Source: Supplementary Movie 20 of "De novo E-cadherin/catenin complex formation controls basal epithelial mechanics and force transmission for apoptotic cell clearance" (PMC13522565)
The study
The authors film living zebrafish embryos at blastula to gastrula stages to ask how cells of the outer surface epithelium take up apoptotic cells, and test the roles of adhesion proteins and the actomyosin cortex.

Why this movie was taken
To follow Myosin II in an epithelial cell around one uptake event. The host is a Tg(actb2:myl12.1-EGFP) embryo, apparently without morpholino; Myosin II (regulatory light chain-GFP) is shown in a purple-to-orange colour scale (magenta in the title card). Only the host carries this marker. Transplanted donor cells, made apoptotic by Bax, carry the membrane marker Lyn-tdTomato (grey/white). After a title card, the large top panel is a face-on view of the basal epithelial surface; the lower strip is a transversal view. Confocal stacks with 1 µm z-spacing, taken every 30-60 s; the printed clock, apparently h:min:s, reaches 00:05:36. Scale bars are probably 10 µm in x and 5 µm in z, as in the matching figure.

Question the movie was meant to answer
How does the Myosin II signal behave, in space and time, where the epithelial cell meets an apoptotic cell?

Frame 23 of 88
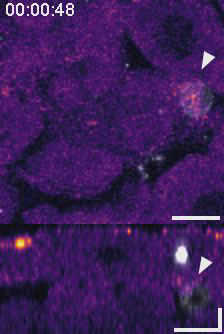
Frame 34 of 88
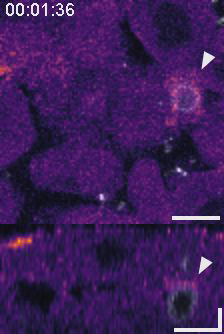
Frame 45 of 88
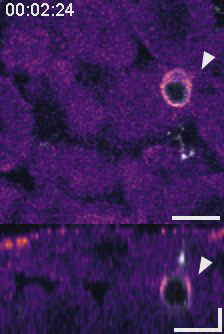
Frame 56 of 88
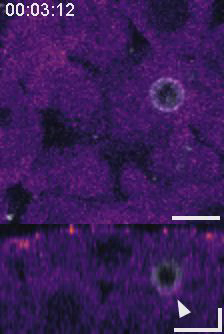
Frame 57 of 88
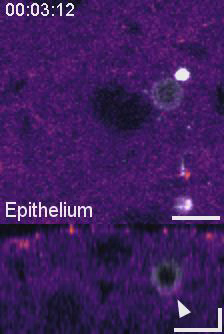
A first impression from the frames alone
Myosin II peak passes from apical-side cap to flank belt to deep patch, then disappears. Seen: foci at the contact, a cap on the epithelial side, a strong flank belt with a weakened cap, a weak deep patch with nearly bare flanks, then no enrichment. Inference: one contractile zone may sweep along the target from first contact to closure, clearing behind itself. Separate pools assembled in turn, or changing section planes, could look similar. Known from other work cited in the notes: in macrophages actin leaves the cup base as pseudopods advance. A travelling Myosin II zone in an epithelial eater would be a useful parallel.

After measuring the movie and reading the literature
Dying cell rises past a basal myosin zone
In the one uptake event filmed this way, a fish skin cell's contractile protein appeared above a dying cell, then around it, then beneath it, mostly because the dying cell rose about 7 micrometres past a zone that stayed near the skin cell's underside.

This rests on one Myosin II event at eight time points. The test the claim most needs, a second Myosin II uptake seen from the side, could not be run: Movies 21 and 22 are face-on only.

Within that event the reported order is real. After arithmetic removal of the grey donor membrane, a cap at 96 s, a belt at 144 s and a deep patch at 192 s each exceed matched patches elsewhere, with the flanks cleared by 192 s and no excess by 288 s. The face-on ring at 144 s shows that the belt is not a product of the strip. Two steps are weaker than reported: the first foci at 48 s are at noise in the strip, and the patch at 240 s needs depth-matched background.

The interpretation is only partly right. A zone sweeping down the target should go deeper into the tissue. Between 96 and 240 s the target rises about 7 µm, while the Myosin II excess shifts 0.7-1.6 µm deeper and stays within 2.9 µm of one level, in 11 of 12 analysis settings; in the other setting two time points drop out. The apical surface does not move after the first point. So the zone changes sides mainly because the target passes it, with a small true descent. p120-catenin in one other event behaves similarly, more loosely: its signal wanders 15-20 px while the target rises 40 px. beta-catenin is partial and alpha-catenin unresolved.

Seen: order, near-fixed level, loss. Untested: that it is one zone, that it contracts, that it closes the cup. Pools assembled in turn would look alike at 48 s spacing. The source reports that Blebbistatin leaves control uptake efficiency unchanged but enlarges phagosomes, so any such zone is not required for uptake.

The source already gives progressive enrichment until closure and rapid loss in eleven events, and its arrowheads mark the change of side. Fig. 6 could not be opened; Supplementary Fig. 6C shows only the state before contact. In macrophages, constriction travels along the target and Myosin II acts at closure; in retinal epithelium myosin phosphorylation peaks at the cup and is then lost.

I rate this a new case of a known kind. What remains is a cheap test: re-measure the source's eleven events against the epithelium's basal surface rather than along the target.

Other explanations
1. One zone actively sweeping down the host cortex (first reader). For: correct order in the target frame, flanks clear, small descent of 0.7-1.6 µm, belt extends down the flank at 144 s. Against: that descent is a minor share of the relative shift of about 35 px (7 µm). As the main cause about 15%; as a minor contribution likely.
2. Separate pools assembled and lost in turn. For: 48 s gaps, rebound in level between 192 and 240 s. Against: nothing direct; pools all lie near one level. About 20%; only photobleaching or faster imaging can separate it.
3. Section plane or display artefact. Against: depth-matched background, orthogonal ring, placebo boxes, p120-catenin. About 5%; still possible for the 48 s foci and 240 s patch.
4. Membrane crowding or donor bleed-through. Against: grey cancels in red minus green; donor ring persists at 288-336 s without myosin excess. Under 5%.

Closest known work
Nearest: PMC8585483 (opened, passages). Macrophages eating soft beads: indentations at the cup rim travel along the target until closure, with Myosin II purse-string contractility specific to closure. Same: constriction zone passing pole to pole, late Myosin II role. Differs: macrophage, antibody-coated beads, force and actin maps.
PMC13522565 (source, opened): same event, time course and contact site, not the tissue-frame position.
PMC9485704 (opened, passages): retinal epithelium; myosin light-chain phosphorylation maximal at formed cups, gone once the particle is in the cytoplasm. Differs: culture, apical uptake, tens of minutes.
PMC5380344 (abstract only): RhoA rises at the cup just before ingestion of apoptotic cells. PMC13142426 (abstract only): Myo1e/f and cup stages.
Left as new: only that the Myosin II zone stays near the epithelial basal level while the target moves through, in 1 event.

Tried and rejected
48 s foci as a distinct step in the strip: at noise. Raw sector scores at 240 s: inside the null. Box bias: shell measurement, six box limits at two thresholds, and placebo columns; one setting loses 96 and 192 s. The first version of this test stopped on an empty value and was rerun. Movies 21 and 22 for pole position: no strip. alpha-catenin too noisy. beta-catenin ring then deep patch by eye only. Fig. 6 unavailable.

